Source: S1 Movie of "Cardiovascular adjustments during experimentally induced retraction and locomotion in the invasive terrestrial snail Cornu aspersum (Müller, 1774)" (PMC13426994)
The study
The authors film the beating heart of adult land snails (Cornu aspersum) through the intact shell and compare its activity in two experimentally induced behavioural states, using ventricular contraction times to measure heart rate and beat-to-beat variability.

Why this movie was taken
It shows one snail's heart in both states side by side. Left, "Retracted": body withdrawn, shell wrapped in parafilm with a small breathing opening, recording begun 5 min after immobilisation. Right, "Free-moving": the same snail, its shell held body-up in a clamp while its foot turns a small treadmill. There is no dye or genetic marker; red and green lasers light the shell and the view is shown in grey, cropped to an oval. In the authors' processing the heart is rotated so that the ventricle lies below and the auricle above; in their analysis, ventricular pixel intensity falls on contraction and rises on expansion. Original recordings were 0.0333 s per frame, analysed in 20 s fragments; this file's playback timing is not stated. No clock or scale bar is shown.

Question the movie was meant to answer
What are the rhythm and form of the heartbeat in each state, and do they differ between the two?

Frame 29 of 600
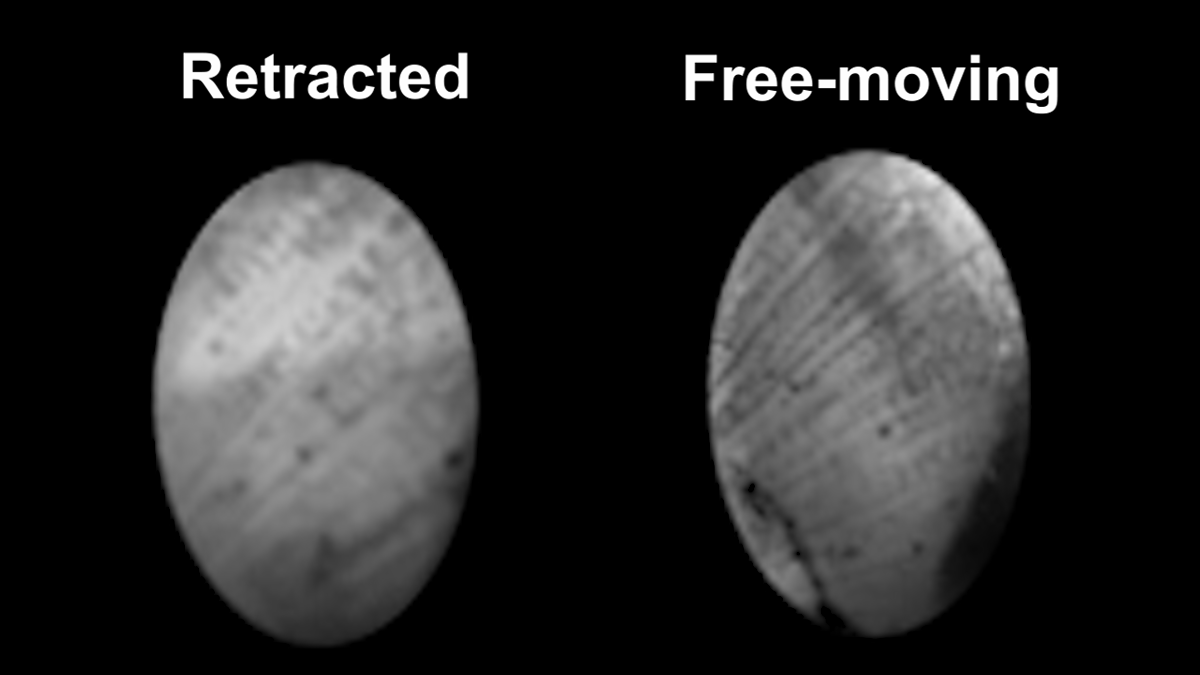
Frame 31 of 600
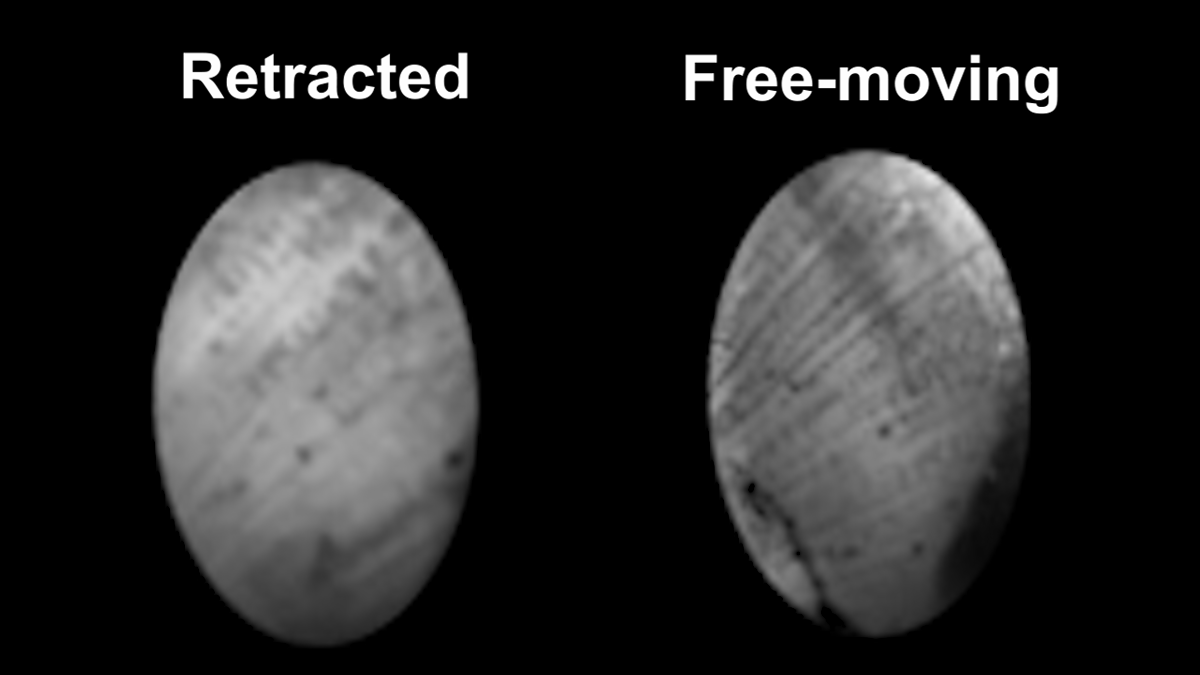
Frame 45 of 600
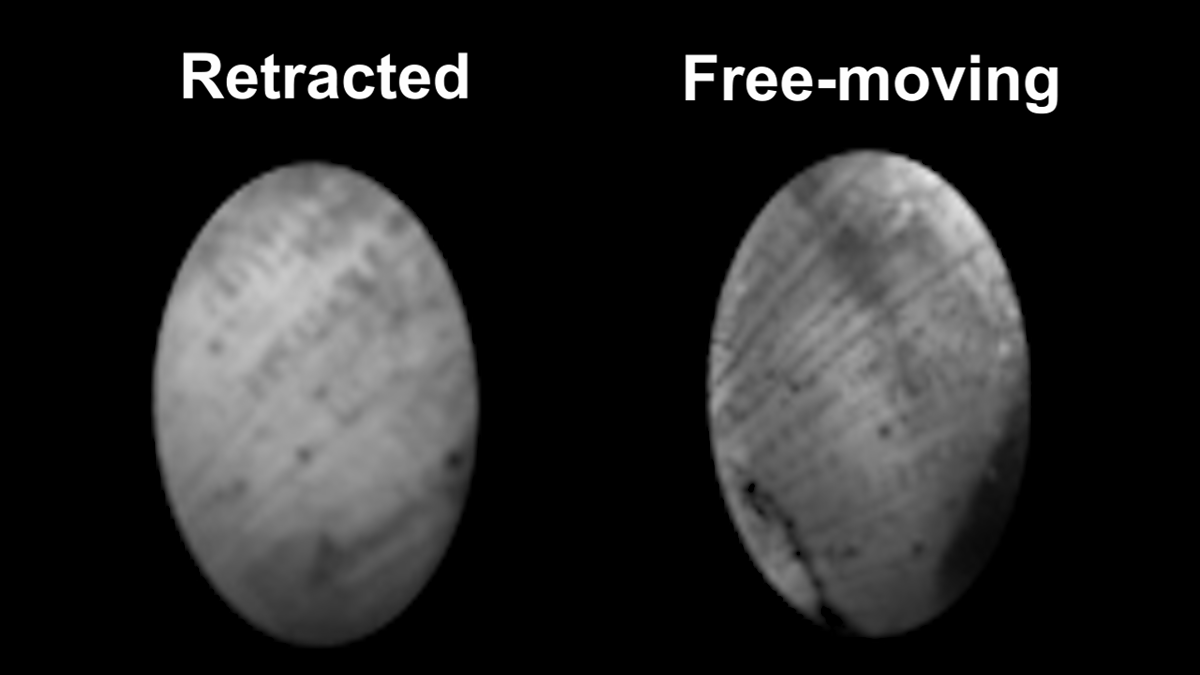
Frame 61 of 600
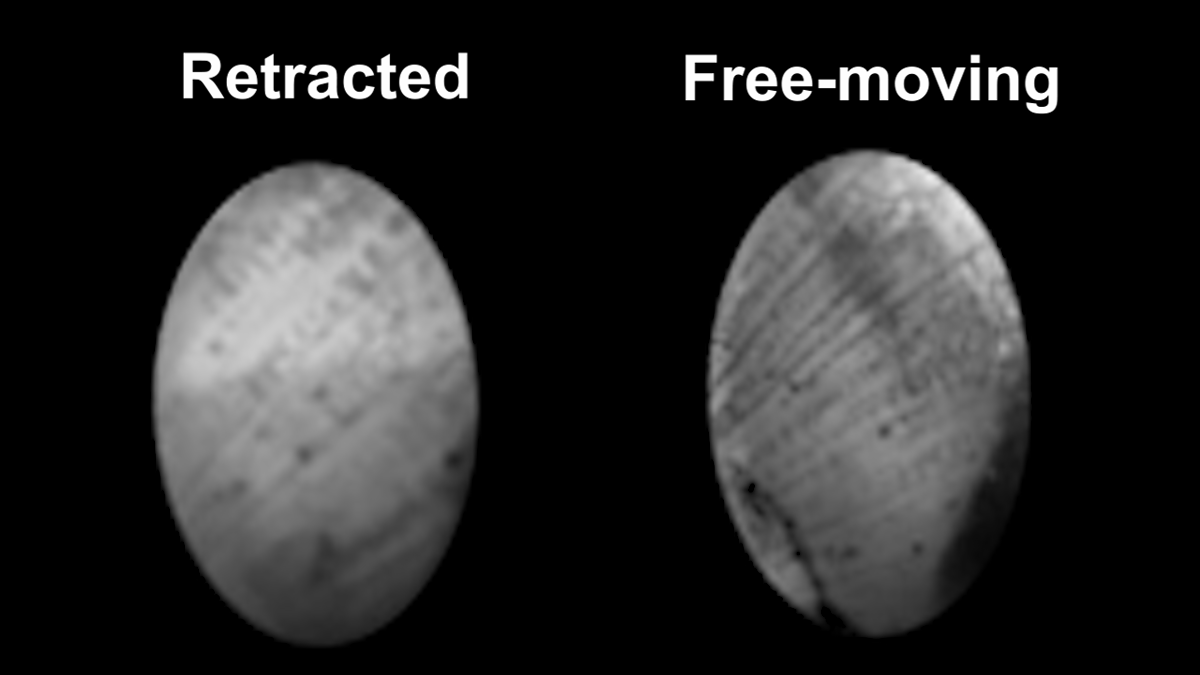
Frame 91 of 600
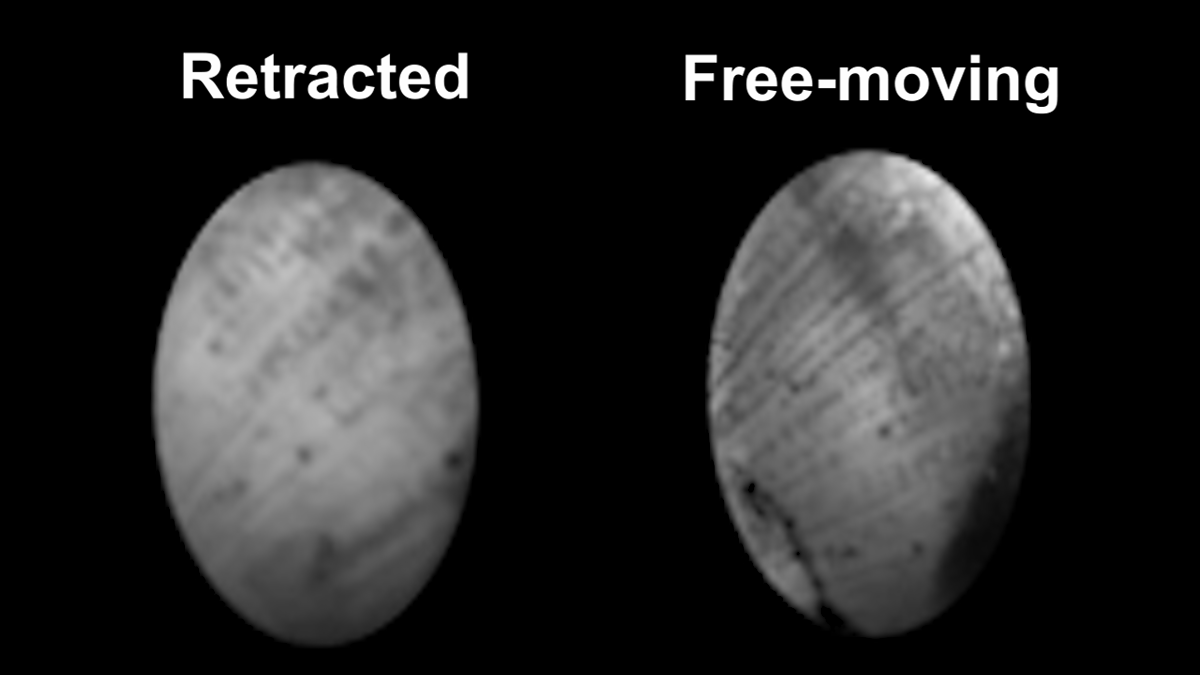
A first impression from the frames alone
Auricular emptying deepens beat by beat, drops back after the first long cycle, then builds again. The auricular zone left behind after each fast stroke grows darker in order: moderate after the stroke near frame 28, darker after 86, darkest after 146. It is almost absent after 231, slight after 390, then darker again after 446, 503 and 560. If darkening of this zone means emptying, auricular contraction climbs in two staircases of three to four beats, with a drop between them. The notes treat the shallow stroke near 231 as an isolated event. Muscle staircases are known in other hearts. Here the build-up could reflect calcium loading, fading inhibition or progressive redistribution of hemolymph, and none of these is measured. A slow shift of the heart toward or away from the shell could imitate it, although the shell marks stay fixed.

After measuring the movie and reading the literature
Snail auricle weakens around pause, then recovers
In one withdrawn snail, the two beats either side of a single long heart pause emptied the heart's filling chamber least, and most of the strength came back on the very next beat.

This rests on one pause in one snail, and the cause is untested: no nerve, calcium or pressure was recorded, and no second isolated pause was available.

A snail's auricle fills while the ventricle slowly contracts, then empties in a quick stroke that refills the ventricle. The first reader saw this stroke deepen over several beats in the retracted snail, drop back, and deepen again. I measured all eight strokes relative to the brightness just before each one.

The drop is real. Strokes 230 and 390, either side of the pause, are the two shallowest of eight in 64 of 64 ways of measuring: depth runs 14.1, 18.2, 18.1, 13.7, 12.6, 16.0, 16.7, 17.5 %. The left, middle and right flanks agree, as does left-edge travel, and shell marks stay still.

The staircase is weaker. The first series is one step and a plateau. After the pause, most recovery comes in one beat: 97 % of spatial blocks rise at that step, but only 62 % and 54 % at the next two. The later climb is clearer high in the auricle, where the reader looked, because the emptying front reaches further up. A slow dimming makes the last beats look darker than they are.

Why does it weaken? The stroke at 230 is weak before the standstill and after a late ventricular systole; the ventricle fills least at 230 and contracts most shallowly just after the pause. Slowing and weakening together fit a passing inhibition. Against this, the next ventricular systole is already the deepest, so the chambers do not recover in step. An intrinsic rest-dependent staircase is close behind: the two weakest strokes follow the two longest intervals, but with seven intervals no auricular correlation is significant. Stretch, judged by a boundary proxy, does not track depth here, though it does on one of two lines in the free-moving panel.

Controls are thin. The same snail when moving dips mildly as its beat slows, without a significant interval-depth relation. The second snail shows similar strong strokes when retracted and nearly constant ones when moving (CV 1.4 %), with no isolated pause.

The source appears to plot this episode in Fig 3A, ventricle only; Fig 2, Table 1 and the supplementary tables add no auricular measure. Staircases are known in other hearts, as in the fly. This is a modest new case of a known kind. The decisive next step is to align auricular depth on many pauses in the authors' longer recordings.

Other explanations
1. Intrinsic rest-dependent staircase (calcium handling), about 25 %, untested. FOR: the two weakest strokes follow the two longest intervals (85, 160), and recovery runs at a steady 56-57 frames. AGAINST: auricular depth v preceding interval rho -0.34 to -0.67 in the main zones, none significant, n = 7; most recovery occurs in one beat; S2's long-interval strokes show no series. Not separable from inhibition here.
2. Filling or pressure under retraction (among the authors' suggestions), about 22 %, pressure unmeasured. FOR: the shallow ventricular systole before 390 could limit auricular filling; in the free panel depth tracks the boundary start on one of two lines (rho 0.72, p 0.004; the other 0.44, p 0.11). AGAINST: no relation in the retracted heart (rho 0.12-0.20, p > 0.6); 145 and 230 start from about the same boundary yet differ 18.1 v 13.7 %. The boundary is only a proxy for stretch.
3. Ordinary beat-to-beat variation: the later small steps may be only this, about 8 %, but it does not explain the 64-of-64 dip. The steady S2 free-moving heart varies by CV 1.4 %.
4. Emptying cut short by ventricular systole, about 3 %. The auricular minimum comes before a 10 % ventricular fall in all 8 beats, though at 390 by only six frames; at 230 the ventricle stands still.
5. Optical drift, about 2 % for the dip. It does inflate raw darkness at the end; edge travel shows the same dip.

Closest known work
Nearest: PMC13426994 (source, opened): same pause, apparently same 20 s, ventricle only. Left as new: auricular stroke depth is lowest either side of the pause and mostly back one beat later. 
PMC6102201 (opened by term search): Bowditch staircase in fly heart, negative in wild type, positive in one SERCA mutant; same phenomenon class, but paced, an insect, and no spontaneous pause. 
PMC4596865 (opened by term search): snail atrial secretory protein; background on cardioactive peptides, no beat-by-beat depth. 
PMC8158898 (opened by term search): Cornu aspersum heart rate counted by eye; no depth. 
PMC4413957 (search result only, not opened): beat-to-beat force change after a rate change in rabbit muscle. 
Open-literature searches found no land-snail auricular depth record around a pause; many classic snail-heart papers (such as those the source cites for Helix and Achatina irregularities) are not in this collection, so this absence is weak evidence.

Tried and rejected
Shell-mark drift (0.1 px or less). Truncation by ventricular systole. Stretch from the boundary proxy (no relation in the retracted heart). Hidden weak auricular beats in the pause: a wobble of SD 1.5 % (peaks 252, 297; troughs 272, 332) is strongest at the auricular border, but has about two cycles and correlates -0.86 with the unrelated right panel, so no claim. Automatic edge tracking locks on shell stripes in middle columns; only the left column was used. Ventricular filling v preceding interval gave rho -0.83 to -0.90 (p 0.006-0.02) in three of four ventricular measures, -0.34 in the fourth, n = 7, uncorrected. A first free-panel script failed and was rerun.

